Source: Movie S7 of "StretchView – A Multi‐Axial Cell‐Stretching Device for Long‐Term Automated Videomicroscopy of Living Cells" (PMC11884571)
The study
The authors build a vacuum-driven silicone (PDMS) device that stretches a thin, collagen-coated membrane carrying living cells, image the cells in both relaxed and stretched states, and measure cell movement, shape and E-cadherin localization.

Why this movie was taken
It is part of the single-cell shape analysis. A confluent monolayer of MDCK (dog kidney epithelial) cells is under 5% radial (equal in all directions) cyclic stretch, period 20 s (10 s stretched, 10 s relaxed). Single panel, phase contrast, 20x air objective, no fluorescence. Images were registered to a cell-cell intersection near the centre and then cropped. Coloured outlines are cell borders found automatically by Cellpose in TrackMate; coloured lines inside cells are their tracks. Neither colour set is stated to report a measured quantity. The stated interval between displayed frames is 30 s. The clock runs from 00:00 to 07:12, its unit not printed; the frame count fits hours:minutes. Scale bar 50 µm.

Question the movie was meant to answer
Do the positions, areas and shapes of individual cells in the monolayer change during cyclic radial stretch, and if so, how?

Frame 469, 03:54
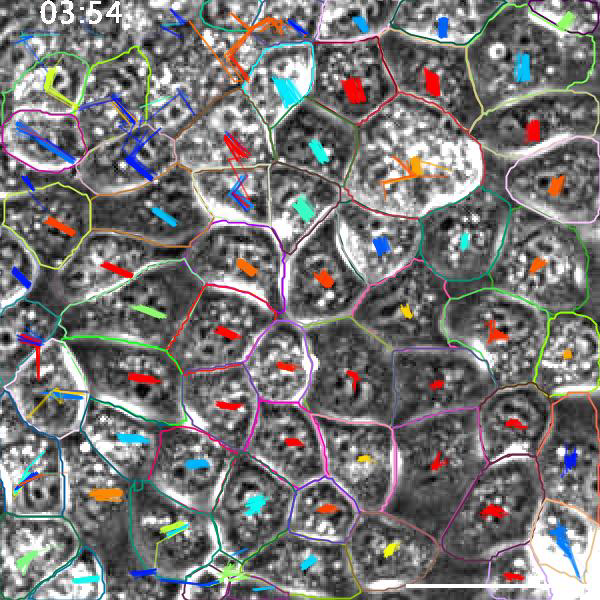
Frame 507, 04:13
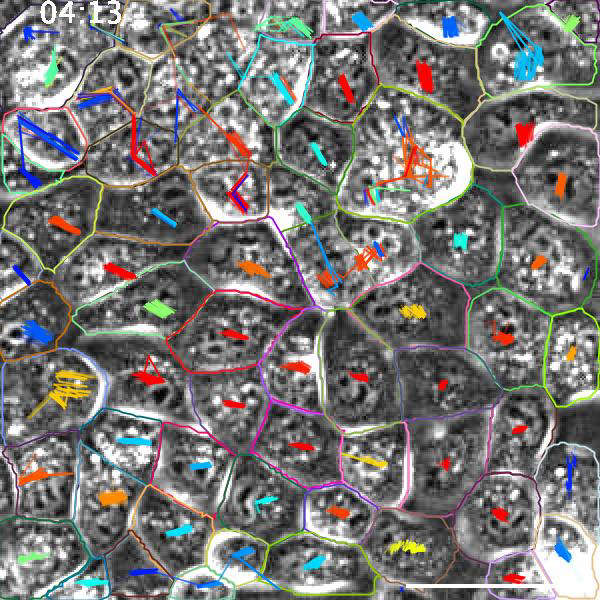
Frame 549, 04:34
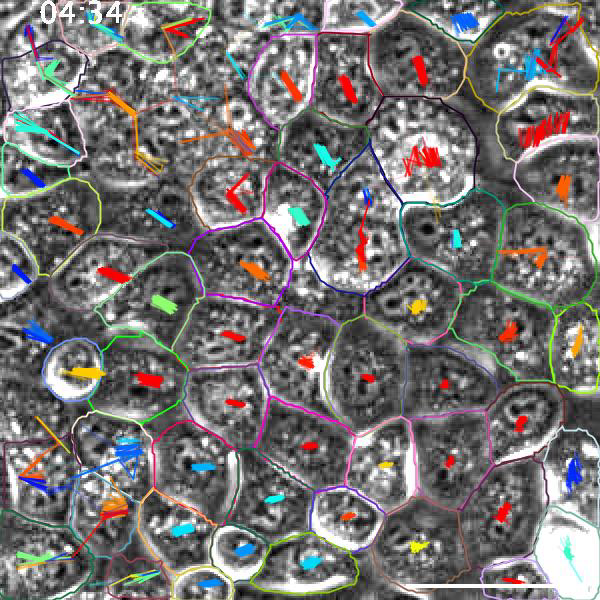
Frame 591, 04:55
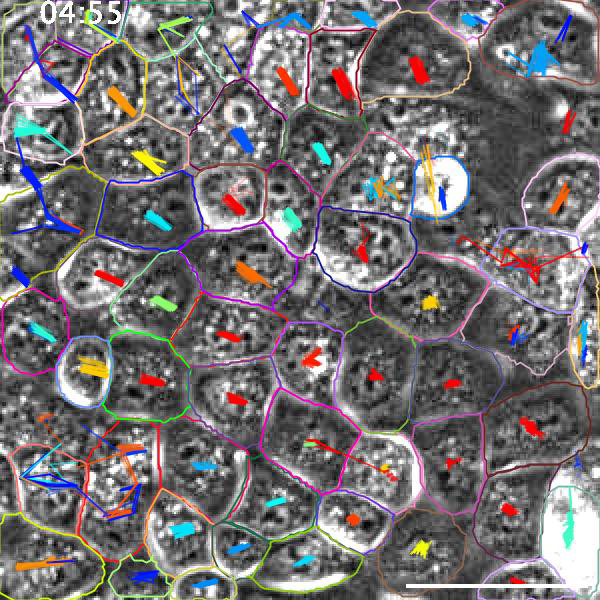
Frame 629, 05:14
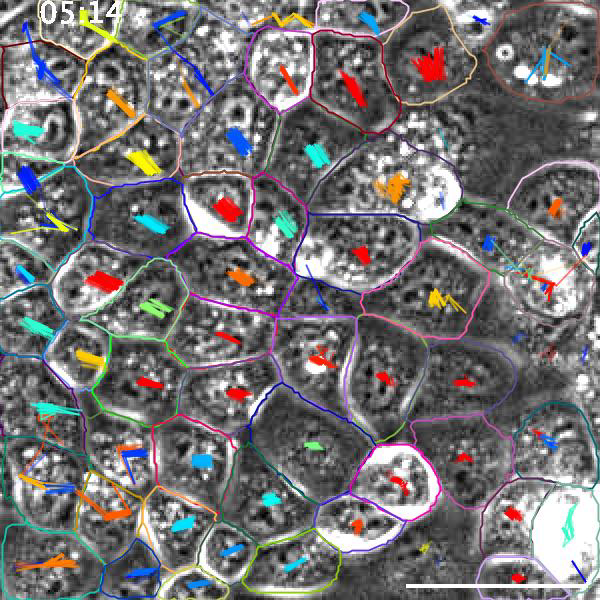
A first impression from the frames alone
Two distant cells contract abruptly within minutes of each other, and the central one collapses. Seen: the central cell narrows over hours, partly recovers near 03:39, tapers by 04:13, then becomes a brilliant body and loses its outline by about 04:19. The far-left cell draws into a compact bright sphere over the same minutes (04:15-04:20), with several cells between them. Retraction of upper-right cells starts soon after (about 04:24). Most other shape changes in this movie build over tens of minutes. Known: mechanical strain and crowding can trigger extrusion and contraction in MDCK. Inference: a shared trigger, such as a stretch irregularity, an unusually large strain step, or a calcium or tension wave, may have acted on cells already near a threshold. With only two main events, chance is a serious alternative.

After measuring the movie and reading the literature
Two separate cells collapse minutes apart, probably by chance
In one recording of a rhythmically stretched kidney-cell sheet, two cells about 80 µm apart shrank abruptly about three minutes apart; the stretch was steady whenever it could be measured and the wider field showed no clear burst, so coincidence is the likeliest reading, though a shared signal was not tested.

Two of two named cells in this stretched MDCK sheet change abruptly and nearly together, in one recording. The central one had narrowed, widened and tapered over hours; it lit up at its lower tip at frame 509, was a compact bright body at 511 and had no outline by about 519. The far-left one, about 80 µm away, was spread at 509, contracting at 513 and a small bright body by 517-519. Movie S6, the same recording, shows both, and a brightness-jump scan ranks the sites second and third. The observation is right.

What is untested comes first. There is no calcium, myosin or death reporter, no pressure log for this run, no scanned static control and no independent repeat. The cause is therefore not shown.

Two corrections matter. The outcomes differ: the central cell is lost, as in extrusion, while the left cell stays and partly re-spreads. And the clock is wrong: S6 steps six frames per S2 step at 19 of 19 evenly sampled points, with frame 505 at 420 min. Frames are 50 s apart, so the events fall at about 7.0 h with a lag of about 3.3 min.

The proposed shared trigger gains no support. The strain step is steady at 73 of 73 sampled pairs, including those at 420 and 430 min, which rules out a lasting change but not a single odd cycle between samples. Over the full S2 field, roughly 27 times the crop, the event window is not an outlier: 12 new bright peaks against a mean of 8.1 and a maximum of 16. A stricter count was withdrawn because it missed both cells. The median of 34 matched cells shows no sheet-wide contraction.

Some measurements point the other way. Only three or four events this abrupt were confirmed by eye, and random timing puts a pair within four frames in only 2.8-5.5% of draws, although the pair was chosen after the fact. The share of the crop changing abruptly is high at these frames, 89th to 95th percentile, partly because of the two cells themselves. The field count is somewhat above average at the upper thresholds. I therefore hold chance at about 75%, with a slow shared local condition at 12%, a wave at 8% and one odd cycle at 3%.

The upper-right retraction is slow, over about an hour, not a third synchronous event. The parts of the source paper read do not report the pair; Figure 7 stops at 3.5 h. Extrusion from MDCK sheets is known (PMC7810754). What remains is one near-coincident pair, and a useful by-product: the 30 s in the S6 and S7 legends should be 50 s.

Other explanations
(a) Shared slow local condition raising the event rate (crowding, rearrangement), about 12%: the S7 abrupt-change trace is raised near frames 480-520, but higher near 645. (b) Calcium or tension wave, about 8%: the lag would fit roughly 0.4 µm/s over 80 µm; by eye the cells between do not contract, which was not measured per cell; no reporter. (c) One aberrant stretch cycle, about 3%: no sustained change in 73 of 73 pairs and no jump between kept same-phase frames, but cycles between samples were not seen. (d) Segmentation, focus or splice artefact, about 1%: the pixels change in two overlays and global brightness, saturation and frame difference are smooth. (e) Mitotic rounding of the left cell, about 1%: no daughter pair seen in the frames viewed, 531-753.

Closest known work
Nearest opened: PMC7810754 (passages): extrusion of apoptotic cells from MDCK sheets, basal sealing in about 30 min, typical duration about 60 min. Same: single-cell loss with neighbours closing in. Differs: laser-induced, no stretch, no paired events. Left as new after it: only the near-coincidence of one loss and one partly reversible contraction under stretch, n = 1 pair. Not opened (search openings only): PMC9395404, stretched MDCK II raise cortex contractility; PMC7349681, extrusion review; PMC10112887, extrusion model; PMC11308913, apoptosis-induced ERK waves in MCF10A; PMC13244296, asynchronous calcium oscillations in MDCK. Six searches returned no paper on paired distant contractions in a stretched MDCK sheet; the search covers titles and abstracts only.

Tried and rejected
Track-streak length in S7 as a strain gauge: noisy and dominated by streak thickness; its slope read higher after the onset (2.3 against 1.0, sd 1.6 over the movie) while the companion length ratio read lower (10.4 against 11.6), so it is uninformative. Affine fit between kept S7 frames: same phase, cannot read strain amplitude. Per-cell shrinkage count: flagged 0 cells in every bin and so missed the left cell; not used. The stricter S2 detector (3 new bodies against mean 3.1) listed neither of the two sites at 430 min, so it failed its positive control and is withdrawn as evidence. The second S2 detector finds the left cell strongly (52.7) but gives 19-27 at the central site in three consecutive intervals, so it does not time that cell; its peaks were not checked by eye, and an excess of a few cells could hide in its counts.

